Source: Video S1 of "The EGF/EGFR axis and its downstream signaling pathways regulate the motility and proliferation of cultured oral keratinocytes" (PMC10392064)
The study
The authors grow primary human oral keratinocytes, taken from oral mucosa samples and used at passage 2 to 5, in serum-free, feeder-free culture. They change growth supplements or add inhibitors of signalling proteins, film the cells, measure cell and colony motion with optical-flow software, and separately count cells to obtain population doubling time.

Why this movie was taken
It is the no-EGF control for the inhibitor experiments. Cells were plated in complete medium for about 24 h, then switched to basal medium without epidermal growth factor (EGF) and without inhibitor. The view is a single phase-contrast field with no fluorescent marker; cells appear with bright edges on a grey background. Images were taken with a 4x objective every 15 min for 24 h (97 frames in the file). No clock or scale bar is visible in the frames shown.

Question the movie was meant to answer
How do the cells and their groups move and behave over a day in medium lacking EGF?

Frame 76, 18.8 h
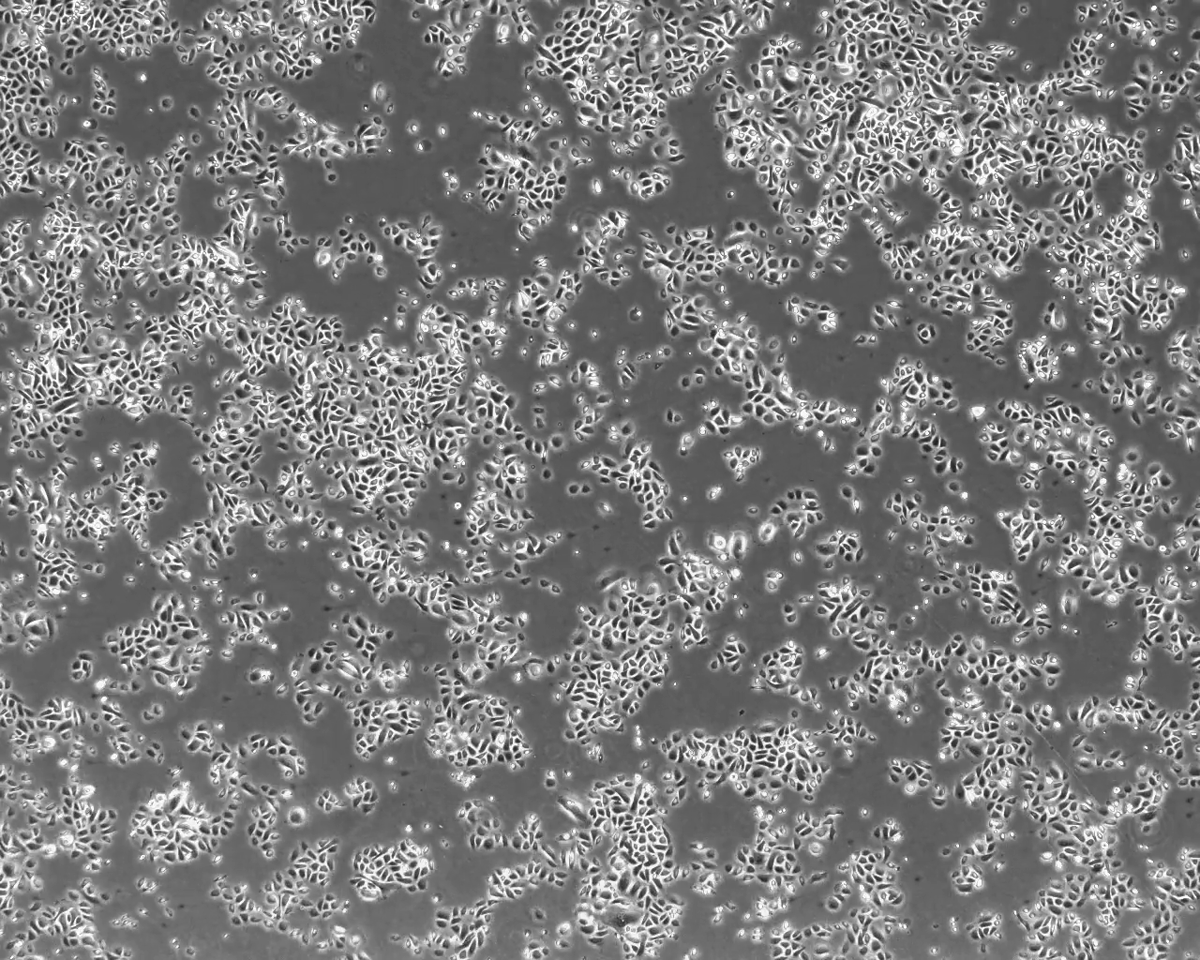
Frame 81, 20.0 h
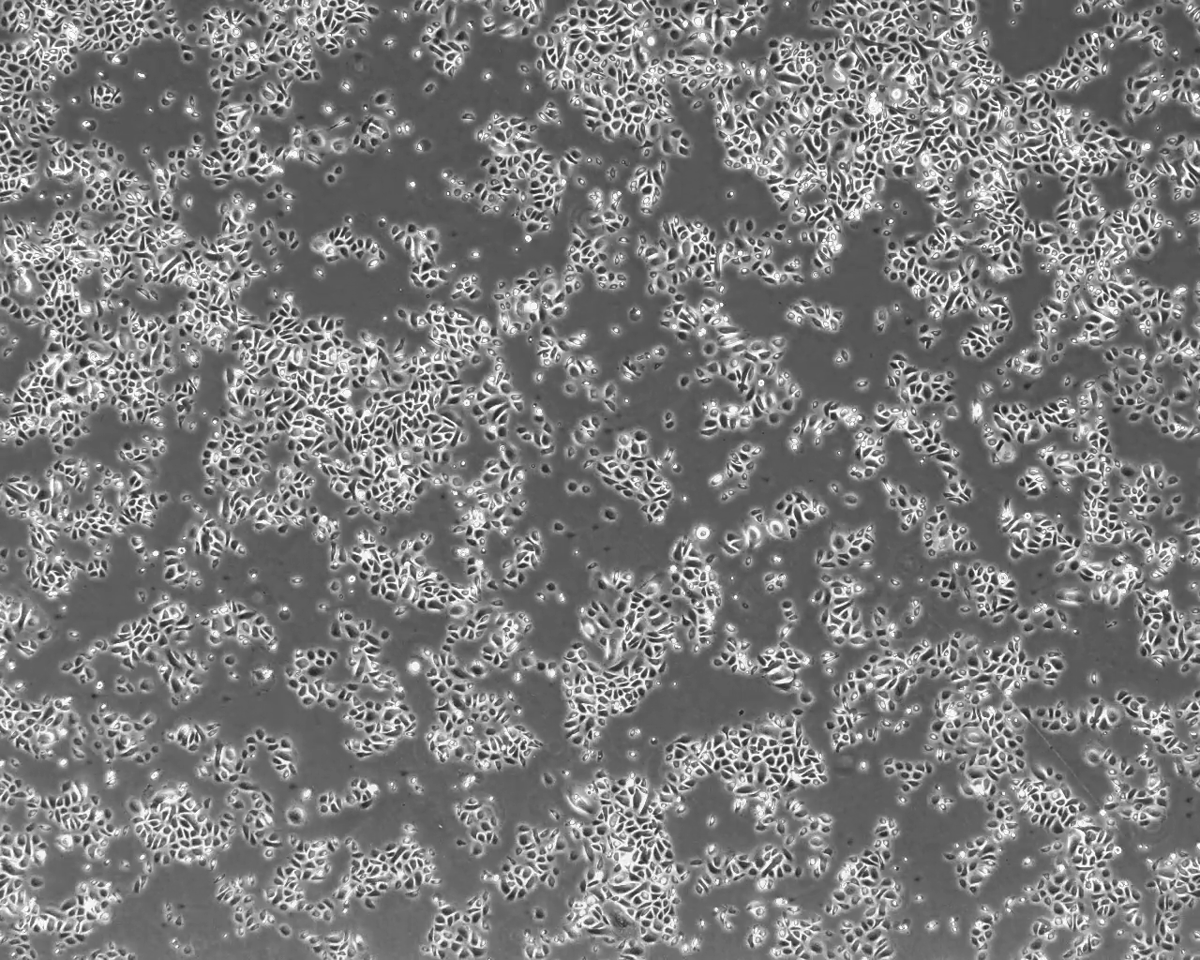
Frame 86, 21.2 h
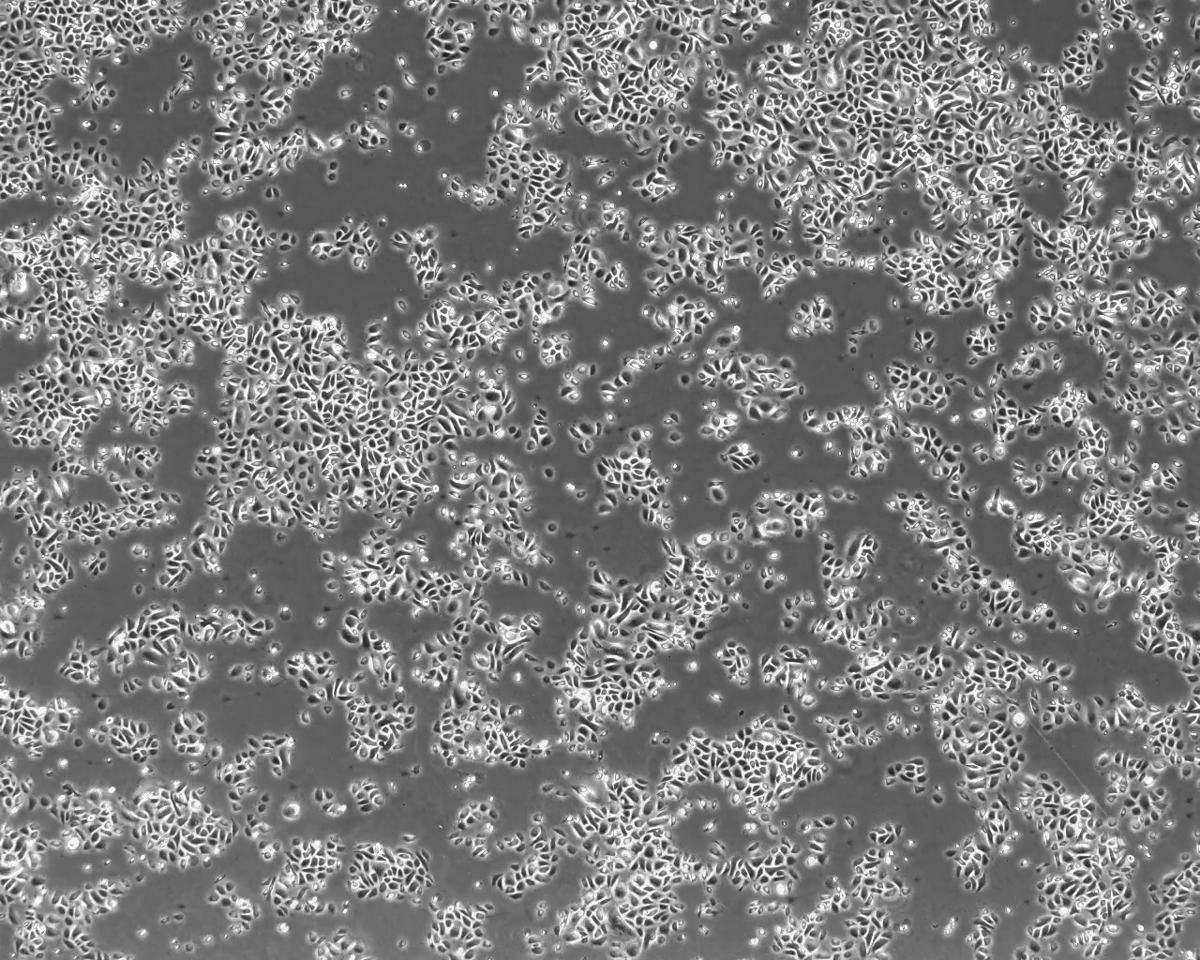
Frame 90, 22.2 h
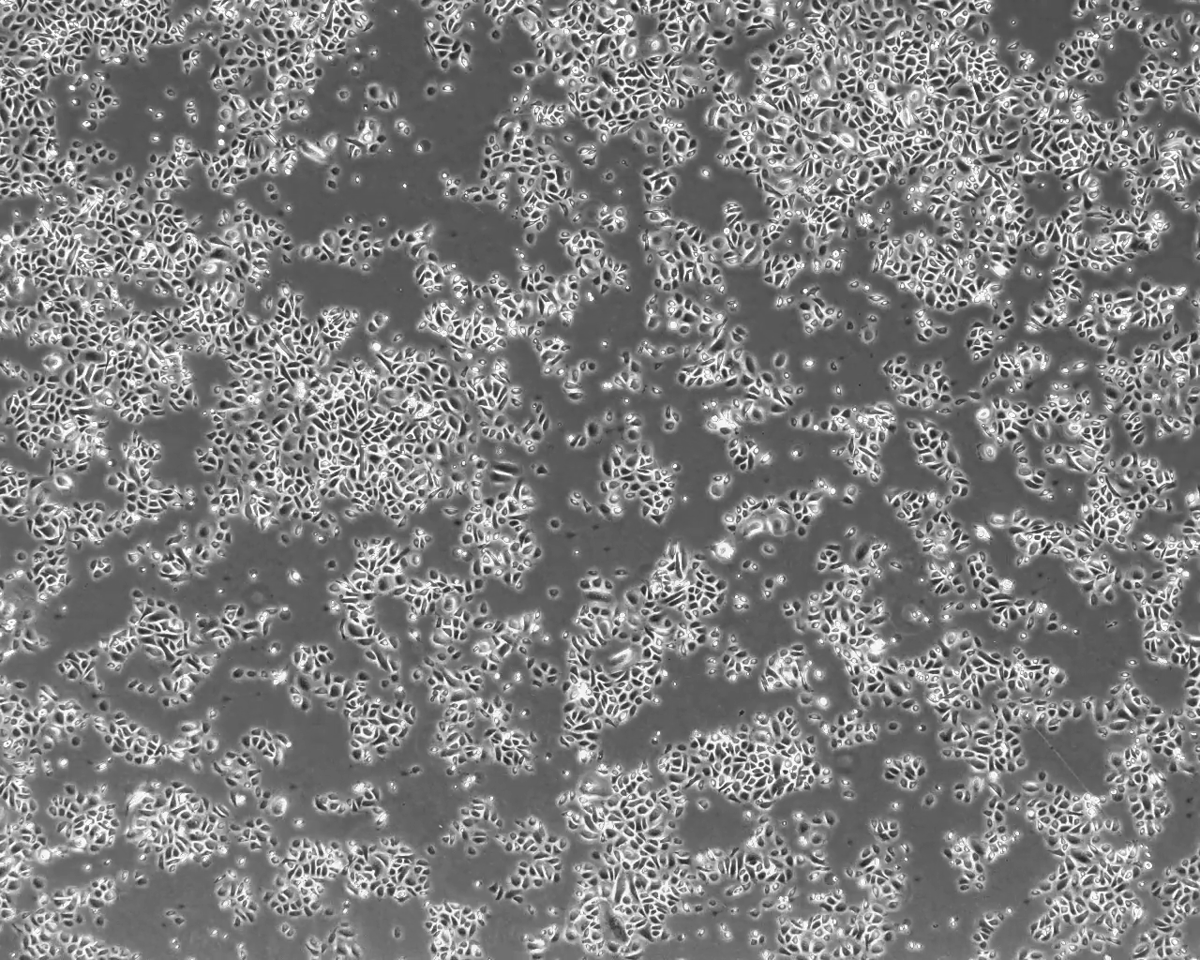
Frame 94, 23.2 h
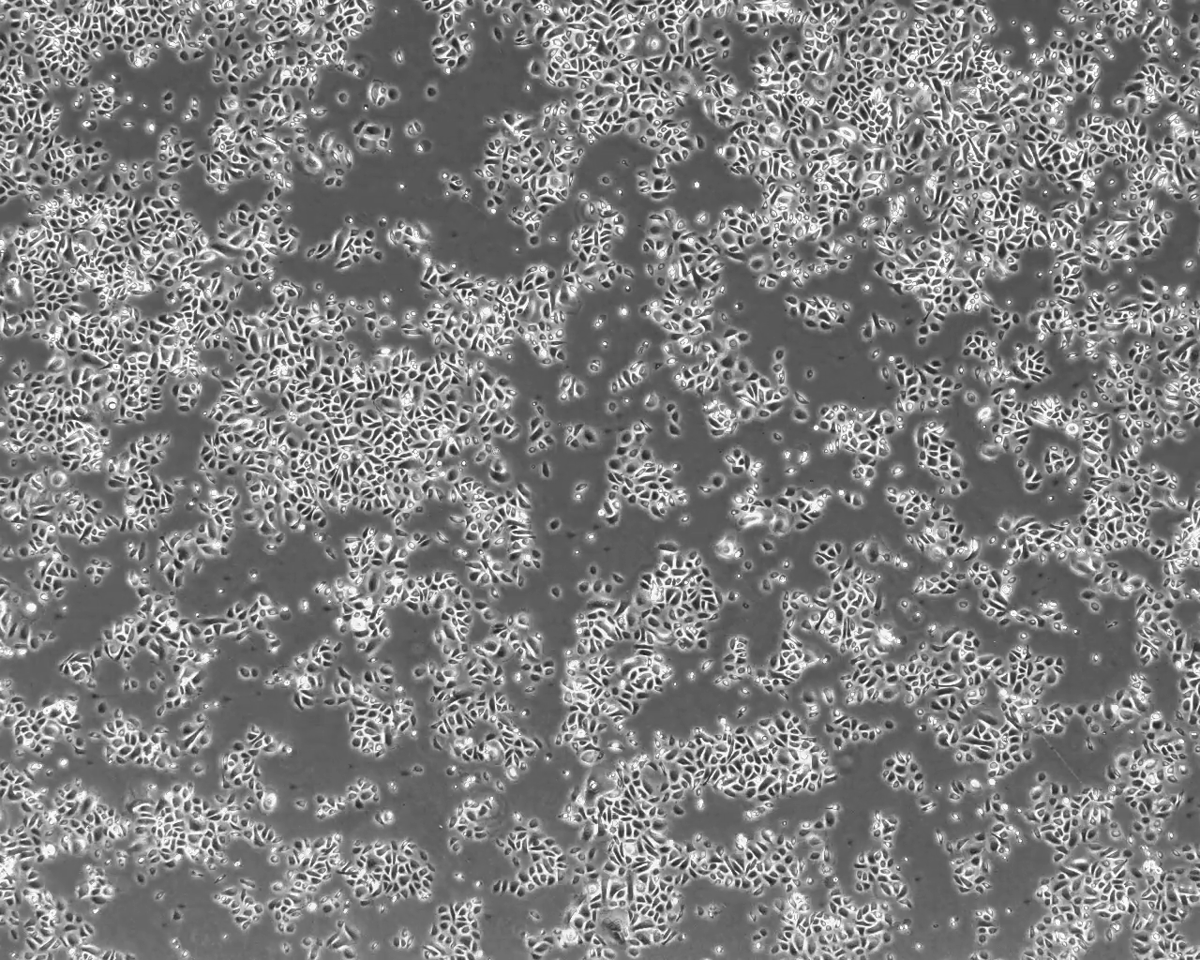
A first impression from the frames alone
Keratinocytes still enter mitosis 19-23 h after EGF withdrawal, probably too late to be only cells already committed to divide. Seen: cells round up and become two daughters at 19.0-19.8, 20.0-20.2, 21.0-21.5 and 22.8-23.2 h, and earlier notes estimate a roughly 1.8-fold rise in cell number over the day. Established: a mammalian cell past the G1/S commitment point usually reaches mitosis within roughly half a day, and continued growth-factor signalling is usually needed to pass that point. Inference: at least some of these late dividers probably passed G1/S without added EGF. Autocrine receptor ligands, remaining supplements, integrin signalling, or mitogen signalling inherited from complete medium could support this. A long S/G2 in primary cells remains an alternative.

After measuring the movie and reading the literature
Mouth-lining cells keep dividing without added EGF
In one movie of human mouth-lining cells without the growth factor EGF, at least two clear divisions occur after 19 hours and cell number keeps rising, which is real but agrees with the paper's own finding that these cells still multiply, more slowly, without EGF.

Neither S-phase labelling nor ligand block can be done on these files, so when each cell entered the cycle, and what drove it, is untested.

The observation is real. Of four reported events, two are clear: a flat cell at the upper left rounds at frames 77-79 and is two cells at frame 80, and one on the right rounds at frames 91-92 and is two at frame 93. One at the lower left is probable; the one at 20.0-20.2 h is ambiguous because neighbours crowd in. Frames are neither duplicated nor drifting. With time hidden, 6 of 36 early and 5 of 36 late candidates looked like divisions. That excludes a collapse, not a moderate change. Cell bodies increase 1.6-1.9 fold, with the second-half rate about a tenth lower; another threshold gave a larger fall in the last third. Both depend on contrast and on cells crossing the edges.

The interpretation reaches a sensible conclusion with a wrong clock. The Methods say that cells were moved to basal medium with or without EGF, given inhibitor 24 h later and filmed after 36 h or more. If the control was filmed with its series, which I infer, late divisions fall about 79-83 h after withdrawal. Leftover commitment is then unlikely. Remaining supplements are too: basal medium contains albumin and antibiotics but no growth factor.

The paper already shows growth without EGF: a doubling time of about 2.4 days in two figures, against 1.7-1.8 with EGF. This movie's field gained cells faster than that mean predicts, about 1.33 fold a day, as did the EGF field, so part of the counted gain may be immigration or counting bias. The text does not discuss individual divisions.

A weak phosphorylated EGFR band remains without EGF. Growth with EGFR inhibitor was lower than in the no-EGF movie, but these are single fields and the paper's doubling times for the two do not differ significantly. Keratinocytes release TGF-alpha, and an autocrine loop was proposed in 1989. Self-made ligands are my preferred, untested cause. Growth continues with the inhibitor, so EGFR-independent support or an incomplete block stays open.

This is an ordinary result: slower, continuing proliferation without added EGF, already measured by the authors. What remains is the timing of a few divisions, and a warning that the movie's time zero is probably not the time of withdrawal.

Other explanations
1. Only cells committed before withdrawal divide: about 5%. Against: no collapse of division, 1.6-1.9-fold gain, about 60 h prior withdrawal on the Methods' schedule. For: filming time of this file is not stated; last-third rate fell in a check. 2. Gain is mainly immigration, spreading or contrast change: about 7%. Against: divisions seen directly. For: the gain exceeds what the paper's mean doubling time predicts (about 1.33 fold per day); cells cross edges; counts depend on threshold. 3. Dying or overlapping cells mimic division: true of most candidates, not of the two clear events. The following are causes within the best explanation: 4. EGFR-independent support (matrix, PI3K tone): about 35% as main route. For: growth persists with PD168393. Against: block may be incomplete, p-EGFR still faint. 5. EGF carried over from plating medium: about 10%.

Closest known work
Nearest: PMC10392064 (source, opened): same cells and medium, doubling times show growth without EGF; endpoint counts, not timed divisions. What is left as new is only the timing of individual divisions within the movie. PMC2247118 (opened by passages): cultured keratinocytes make and release TGF-alpha and have its receptor; autocrine loop proposed; no time-lapse, and its oral samples are carcinomas. Not opened: PMC1968793 (oral carcinoma lines), PMC2363033 (amphiregulin in colon cancer lines), PMC10935907 (keratinocyte cycle duration by live imaging). From memory, untested: early-1990s reports of growth-factor-independent proliferation of normal human keratinocytes.

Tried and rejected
Two runs returned no output. Simple dark-spot count included halos. Absolute-darkness threshold gave 3.75 fold in S2 and the run stopped before finishing all movies. Automatic mitosis rate: about 14,000 bright tracks in S1, mostly halos, still thousands after tightening; used only to feed the gallery. The S2/S3 gallery chose isolated cells and is too small to compare rates. Measurements against a simple reading: S1 and S2 gain cells faster than the paper's mean doubling times predict (about 1.33 and 1.5 fold per day); S7 (U0126) grows more slowly than S2 although the paper finds its doubling time unchanged. Single fields therefore do not stand for the paper's means. Literature searches gave mostly reviews and cancer lines.

